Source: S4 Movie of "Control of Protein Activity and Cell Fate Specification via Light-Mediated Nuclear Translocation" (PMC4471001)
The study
The authors build a genetically encoded, blue-light-sensitive protein tag called LANS. It joins the plant LOV2 domain, with a nuclear localization signal embedded in its C-terminal helix, to a constitutive nuclear export signal. They test it in mammalian cells, yeast and C. elegans.

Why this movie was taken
It tests the tag in a living animal, with light given to a whole C. elegans embryo. The embryo carries mKate2::LANS4 (red fluorescent protein fused to the version with the Smad4 export signal), expressed ubiquitously from the his-72 promoter with the tbb-2 3'UTR. The single grayscale panel shows mKate2 fluorescence, so brightness reports where the fusion protein is. Spinning disk confocal, 100X objective, one image every 10 s; the printed clock (min:sec) runs from 00:00 to 08:50. For photoactivation, 488 nm light was given for 5 s between successive images; the text does not state at which clock times it was on or off. Embryo gently flattened under an agar pad. Scale bar probably 10 µm (as given for the matching figure).

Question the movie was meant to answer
Where in the cells is the fusion protein, and does its distribution depend on blue light, and if so on what time scale?

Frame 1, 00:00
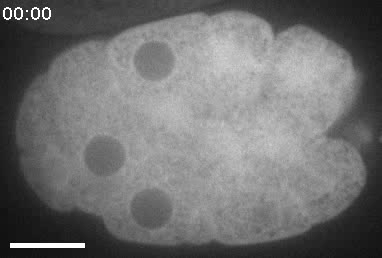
The embryo is a cluster of early blastomeres, each holding mKate2::LANS4 under a balance of nuclear import and export. In LOV2 generally, the C-terminal Jα helix packs against the core in the dark. Here that should mask the embedded NLS, so the constitutive Smad4 export signal, read by the exportin CRM1/XPO-1, dominates. Blue light makes the flavin form a bond with a cysteine in LOV2 and the helix undocks, which should let importins bind the NLS. In darkness the bond breaks spontaneously, so the switch should reset. The movie tests whether this tug-of-war can be tipped, and tipped back, in a living animal.

At present export is winning. Three interphase nuclei, about 5–6 µm across, stand out as smooth discs darker than the mKate2-filled cytoplasm, so their envelopes are intact and keep the compartments separate. They are not black: some fusion protein may remain inside, though out-of-focus cytoplasm also adds light. Small dark specks in the cytoplasm are probably yolk granules and other organelles that exclude the protein. The remaining blastomeres show no clear nucleus; theirs may lie outside the optical section, or the cells may be in mitosis. This distribution fits the dark state, although the light schedule is not given.

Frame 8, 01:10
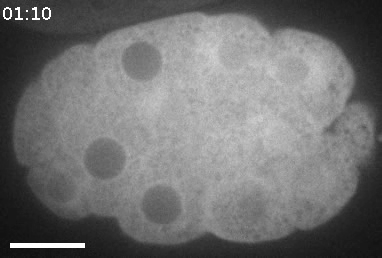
Export still dominates: the three established nuclei stay as depleted of mKate2::LANS4 as before, with sharp outlines, so there is no sign of light-driven import over these 70 s. The stable contrast shows a maintained steady state, though it cannot reveal whether blue light was off.

What changes is which nuclei can be seen. At the start, two neighbouring blastomeres held only a bright, granule-poor zone with no nucleus. From about 00:40 a faint disc emerges within that zone in each, and another darkens in a cell at the opposite end of the embryo. The neighbouring pair are distinctly smaller than the established nuclei (about 4 µm against 5.3 µm) and much paler, only about 8% below their cytoplasm by 01:10. They are probably reassembling after mitosis: a spindle region would push granules aside, the open division would have let the fusion protein mix throughout the cell, and export would only now be clearing it. In one of the pair the bright zone stays on the side facing away from its neighbour, where a spindle pole would lie if the two were fresh sisters, but that is a guess. Nuclei rising into the optical section would look similar, and cells are clearly shifting, as a granular cell or lobe comes into view between two blastomeres. A diffuse dark patch in another blastomere remains ambiguous.

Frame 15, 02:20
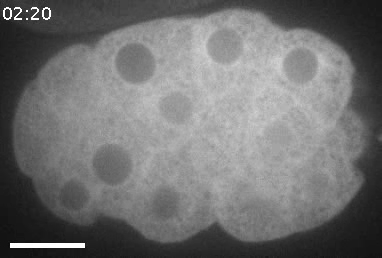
Export is emptying the newly visible nuclei of mKate2::LANS4 one by one. In the neighbouring pair, the pale discs darken steadily, from about 8% to nearly 25% below their cytoplasm, and grow by about a quarter in diameter, to nearly 5 µm, while their outlines stay crisp, so focus drift alone is a poor explanation. This strengthens the post-mitotic reading: the sealed envelope and its pores probably let CRM1/XPO-1 clear protein mixed in during division, while import of other cargo swells the nucleus and dilutes what remains. Clearance takes minutes: the pair are still paler than the older nuclei.

Two more faint nuclei follow, a central one from about 01:30 and another by 02:00 beside the pair. The staggered timing, with two older nuclei unchanged, suggests cell-by-cell cycle progress rather than a shared light response.

The third established nucleus shrinks and blurs, probably leaving the optical section, though entry into mitosis is possible. The nucleus at the opposite end sharpens, probably moving into focus.

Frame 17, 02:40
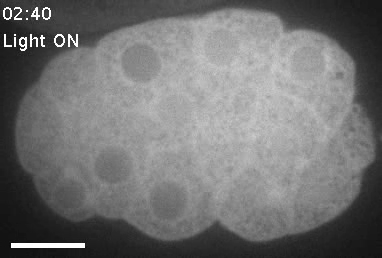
Blue light has tipped the balance toward import. The clock now carries a "Light ON" label. At 02:30, its first appearance, the nuclei are still depleted, so the first pulse probably followed that image. By 02:40 mKate2::LANS4 has risen in nearly every visible nucleus: the older ones become distinctly paler, the neighbouring pair nearly match their cytoplasm, and the central young nucleus almost disappears. Photoexcited LOV2 has probably released its Jα helix, letting importins carry the exposed NLS through the pores faster than CRM1/XPO-1 removes it.

This shared response within about 10 s contrasts with the earlier staggered clearance. The older nuclei keep round, smooth outlines, which argues against envelope breakdown. The young pair also gain faster: by 02:30 they had cleared almost as far as the older nuclei, yet in these 10 s they rise by about a fifth of the cytoplasmic level while the older ones rise by about a tenth. Net import into the young nuclei is therefore stronger, not just nearer to parity at the start. No large nucleus clearly exceeds its cytoplasm yet.

The third established nucleus is again large and well defined, so its earlier shrinkage was focal drift, not mitotic entry.

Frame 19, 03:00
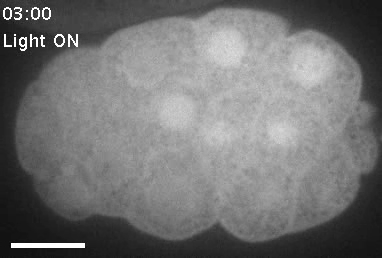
Import now outpaces export strongly enough to concentrate mKate2::LANS4 in several nuclei. By 02:50 the young pair and the central young nucleus have passed their cytoplasm, and by 03:00 all three are clearly brighter than it, by about a fifth. Mixing through a broken envelope could only equalize the compartments, so this reversal, about 30 s after the light label appeared, points to active import through intact pores.

Two smaller bright nuclei also stand out near the embryo's centre by 02:50–03:00. One lies where the last faint nucleus had emerged beside the pair, and has filled from just below its cytoplasm; the other was not distinguishable before, probably because it matched its cytoplasm or lay partly out of focus.

The older nuclei lag: still faintly dark at 02:50, they roughly match the cytoplasm at 03:00. They started only slightly emptier than the pair, so most of the lag reflects slower net import; pore density, importin supply, nuclear volume or uneven light could contribute. Parity alone cannot exclude envelope breakdown in them, particularly where one outline now looks irregular, but the shared timing favours import.

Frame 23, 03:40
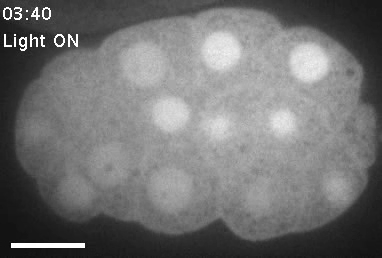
Import keeps winning, and now the older nuclei also concentrate mKate2::LANS4. All three have passed their cytoplasm by 03:10, and by 03:40 they are smooth, round discs some 15–25% brighter than their surroundings. This settles the doubt at 03:00: a broken envelope could not produce this accumulation, so parity there was a crossing point between depletion and enrichment.

The young pair and the central young nucleus stay ahead, growing brighter and crisper; the pair reach about 40–55% above their cytoplasm. Since they started almost as empty as the older nuclei, their lead is mostly stronger net import. They are somewhat smaller, and a higher surface-to-volume ratio may let a given pore density raise concentration faster; differences in pore density, importin supply or light dose between cells are also possible. The two small central nuclei brighten too, and nuclei emerge in further blastomeres, including near both ends, so the response is embryo-wide, although focus affects how bright each looks.

A small dark spot inside one older nucleus from about 03:30 is probably a nucleolus excluding the protein; in other work C. elegans embryos form nucleoli from about the 8-cell stage (PMC3388055). Seventy seconds after the light label appeared, filling is slowing but several nuclei are still gaining.

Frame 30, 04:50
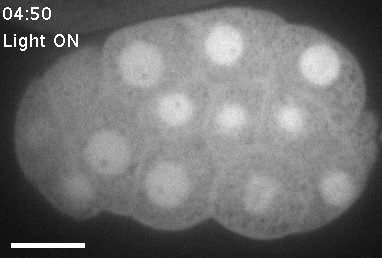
Import and export are approaching a new, light-maintained balance, which differs between nuclei more in level than in timing. The young pair were already bright at 03:40 and show little further gain over the next 70 s, holding about 45–60% above their cytoplasm, so the rapid filling is over. Probably, as mKate2::LANS4 builds up inside, CRM1/XPO-1 exports more of it until efflux matches influx. The Smad4 signal is still present in the lit state, so the cytoplasm is not emptied.

Most older nuclei also level off, by about 04:20, but at only about 25–30% above their cytoplasm. A lower plateau suggests a weaker ratio of import to export in those cells rather than a response still catching up. The one with the dark spot gains longest, but it also sharpens, so focus contributes there. Similar spots now appear in other nuclei, including the central young one. They are probably nucleoli excluding the fusion protein, made visible by the filled nucleoplasm.

A nucleus near the cleft between two blastomeres turns mottled and irregular from about 04:40. This may be early mitosis or a grazing optical section; it remains brighter than its cytoplasm, so the protein has not mixed freely.

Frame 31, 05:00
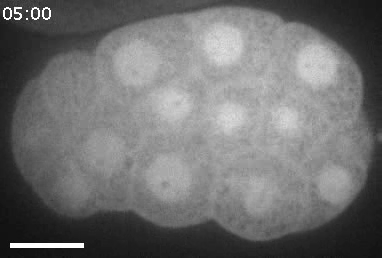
The label "Light ON" is gone at 05:00, and net export has probably begun: every clearly visible nucleus is still brighter than its cytoplasm, but each has lost part of its excess mKate2::LANS4 within these 10 s. The loss is shared by old and young nuclei alike, roughly a quarter to two fifths of the excess, and the young pair, which held the most, fall furthest in absolute terms. Light only drives import while LOV2 stays excited, so CRM1/XPO-1 can now begin to win.

One frame is limited evidence, because several outlines soften, and the probable nucleolus fades in one older nucleus while another sharpens in its neighbour. But a parallel fall in nuclei at different positions, with cytoplasm unchanged, is hard to explain by focus alone. Purified wild-type oat LOV2 recovers in darkness with a time constant of about 55–80 s (PMC3867380), so much of the protein should still expose its NLS; export must be strong enough to reverse the flow after only partial recovery.

The mottled nucleus near the cleft stays irregular and loses contrast; early mitosis and a grazing section both remain possible.

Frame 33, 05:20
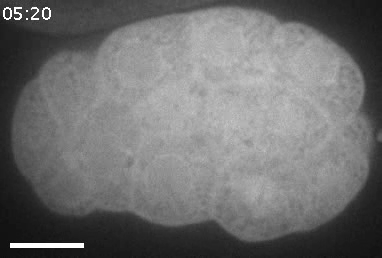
CRM1/XPO-1 export is now emptying the nuclei throughout the embryo. The older nuclei are close to parity with their cytoplasm by 05:10, while the young pair and central nuclei are still visibly enriched; by 05:20 nearly all have merged with the cytoplasm, and some older ones look slightly darker inside faint rims. The dimming at 05:00 was therefore the start of export. Because the cytoplasm stays bright, photobleaching cannot explain the loss, and simultaneous envelope breakdown in so many cells is implausible.

The nuclei lose their excess at a similar fractional rate, with a half-time of roughly 20–30 s. The Smad4 signal never switches off, so as LOV2 molecules revert and hide their NLS, falling import probably lets export win before all have recovered. The older nuclei reach parity first because they held less excess.

The mottled nucleus near the cleft becomes a bright zone crossed at its middle by a dark, bar-like streak, most distinct at 05:10. This favours mitosis, with chromosomes aligned on a metaphase plate excluding the protein, though neither chromosomes nor spindle are directly labelled.

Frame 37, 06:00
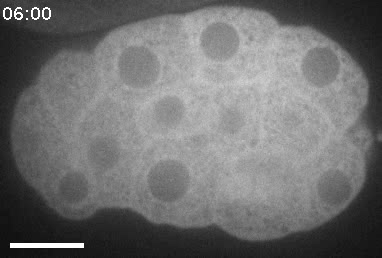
Export has reset the system: within about a minute of the light label vanishing, intact nuclei are again depleted of mKate2::LANS4. The large nuclei fall about a tenth below their cytoplasm by 05:30, are distinct dark discs by 05:40, and deepen more gradually to 06:00, when most are about a quarter below it. Smaller central nuclei follow, emerging mainly from 05:40 to 05:50 and staying paler; they may have held more excess or lie partly out of focus. As LOV2 reverts and the NLS is hidden again, CRM1/XPO-1 probably works almost unopposed. Net loss past parity requires active export through sealed envelopes, since leakage would stop at equality. The import response was therefore reversible and left the transport machinery working.

The mottled nucleus near the cleft is the exception. Its streak is still traceable at 05:40 and dissolves by 05:50–06:00 into a diffuse, bright, granule-poor zone, never a dark disc. This further favours mitosis with envelope breakdown: without a closed compartment, export cannot create depletion.

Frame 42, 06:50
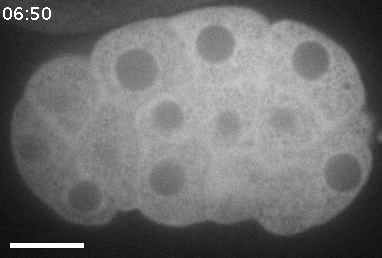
Export is settling into the dark-state balance, with slow further clearing. The large nuclei that were already dark at 06:00 keep crisp, round outlines and still deepen, the young pair from about 26–29% to 34–39% below their cytoplasm, the older one less, but ever more slowly, so the fast phase of mKate2::LANS4 loss is over. A small residual influx, from incompletely masked NLSs, probably offsets CRM1/XPO-1 export.

The smaller central nuclei also darken gradually, and one beside them, barely visible at 06:00, becomes a faint disc by 06:50. Late clearance may contribute, but so may focus, for blastomeres are shifting: near the granule-poor end a nucleus emerges from about 06:10, while an older nucleus beside it fades after 06:30. A large nucleus in the neighbouring cell group pales and blurs from 06:40. These opposite changes do not suggest renewed light-driven import; the fading nuclei are probably leaving the section, although early mitosis remains possible.

The presumed mitotic cell keeps its diffuse, bright zone without a dark disc, consistent with no resealed nucleus yet. The old notch beside it has flattened, and by 06:50 a new shallow indentation appears on its free surface, below where the streaked zone lay, perhaps the start of cleavage.

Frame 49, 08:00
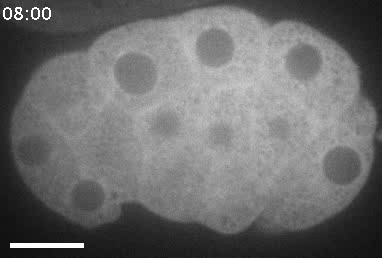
Export keeps the dark-state balance: the large nuclei around the periphery stay crisp, round and depleted of mKate2::LANS4 through these 70 s, with little further change. About three minutes after the light label vanished there is no rebound, so the reset looks stable, with LOV2 probably mostly back in its NLS-masked form.

The presumed mitotic cell is probably dividing. Between 06:50 and 07:00 the indentation on its free surface deepens abruptly into a sharp cleft about 2 µm deep, between a smaller and a larger rounded lobe, and holds to 07:40. It lies in line with the earlier dark streak, where a cleavage furrow should cut between separated chromosomes, and about two minutes after that streak was clearest. By 07:50–08:00 the lobes round up against each other and the cleft shallows. Daughter nuclei do not appear, so a lobe of another cell moving into view remains possible.

The paling nucleus beside this cell shrinks and blurs by 07:00, is only a diffuse shadow by 07:10–07:20, and is lost in its cytoplasm by 08:00. It may be leaving the section, or its envelope may be opening at mitosis and letting cytoplasmic protein flood in; without visible chromosomes I cannot decide. The unchanged large nuclei rule out a general return of import.

The small central nuclei soften by 08:00, and two faint nuclei near the granule-poor end come and go, probably as shifting cells carry them through focus.

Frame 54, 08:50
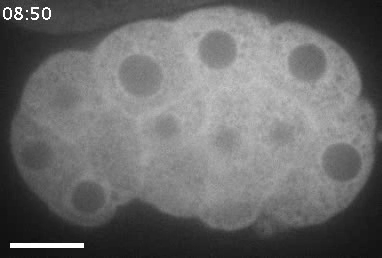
Export still holds the dark-state balance as the movie ends. The large peripheral nuclei remain round, sharply bounded and depleted of mKate2::LANS4, nearly four minutes after the light label vanished. This supports a stable reset: with most NLSs probably masked again, CRM1/XPO-1 export offsets whatever import remains.

The two lobes of the presumed dividing cell stay distinct. The cleft between them is shallower, about 1–2 µm, and from about 08:30 a faint bright line runs inward from it, as a boundary between two apposed cells would. This fits a completed or nearly completed cleavage, although no daughter nucleus has become visible in either lobe; envelopes may not yet have resealed, or the nuclei may lie outside the section.

The blastomeres keep shifting. A pale nucleus returns in a cell near the granule-poor end by 08:10 and stays visible, while the small central nuclei gain and lose contrast without a trend. These differences probably reflect focus, though late clearance could contribute to the returning nucleus.

Overall, the fusion protein moved into intact nuclei and back out within about a minute of each label change. One light cycle supports reversible, light-dependent localization, but does not test repeated switching.

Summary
MKate2::LANS4 shuttles through nuclear pores. Its Smad4 export signal, presumably read by CRM1/XPO-1, is always available, while blue light should undock the LOV2 helix and expose the hidden NLS to importins. From 00:00 to 02:30 export dominated: older nuclei stayed depleted, and several paler, smaller nuclei, probably newly formed after mitosis, grew and darkened one by one. "Light ON" appeared at 02:30. By 02:40 the protein was rising in nearly every visible nucleus. Young nuclei exceeded their cytoplasm at about 02:50 and older ones by 03:10. Gain then slowed to plateaus that differed between cells, about 45–60% above the cytoplasm in the young pair and 25–30% in older nuclei, probably as export came to match import. At 05:00 the label was gone and every nucleus had already lost part of its excess. Nuclei neared parity with the cytoplasm by 05:20, were distinctly depleted by 05:40, and then deepened slowly. Depletion persisted to 08:50 while blastomeres shifted. One mottled nucleus dissolved without becoming dark, and its cell formed a deep cleft at 07:00, so it was probably dividing.

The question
In nuclei that stayed intact, the fusion protein was mainly cytoplasmic without the light label (00:00, 06:00, 08:50) and enriched in the nucleus with it (04:50), though the lit cytoplasm was never emptied. Import was detectable within about 10 s (02:40), crossed parity in roughly 15–40 s and had a half-time of about 15–35 s. Reversal crossed parity in about 20–30 s with a half-time of about 20–30 s, gave clear depletion within a minute, and regained roughly the pre-light depth in one and a half to two minutes. The movie answers clearly for location and reversibility, assuming the label marks illumination. It answers only partly for mechanism and exact kinetics: it shows one embryo, one cycle, 10-s sampling and shifting focus, with no light-insensitive control. The paper's single-cell movie (S5) supplies a partial one: the nucleus in the marked box fills well above its cytoplasm, while unmarked neighbours in the same embryo stay at or below theirs.

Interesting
1. The young pair crossed parity sooner and settled brighter than older nuclei (02:40–04:50), although they were almost as empty when the light came on and filled with a similar half-time. The ratio of import to export therefore seems higher in them. Surface-to-volume ratio, pore density, importin supply or light dose could differ. The difference is fairly certain; its cause is not. Measure import rates in three dimensions against nuclear volume, cell identity and cell-cycle age, with labelled pores.

2. The mottled nucleus showed a dark central bar (05:10), lost its outline by 06:00 while others became depleted, and a cleft formed in line with that bar at 07:00. LANS4 may therefore report envelope integrity. Mitosis is likely, though daughter nuclei never appeared. Image histone and lamin or nucleoporin markers alongside it.

3. The young pair cleared slowly before light but quickly after it: one of them went from about 8% to 29% below its cytoplasm in about 80 s before light (01:10–02:30) and in about 30 s afterwards (05:30–06:00). Export capacity may mature after mitosis, although focus and nuclear growth could contribute, so confidence is low. Apply light pulses at defined times after envelope reassembly, and compare export rates with and without XPO-1 inhibition.

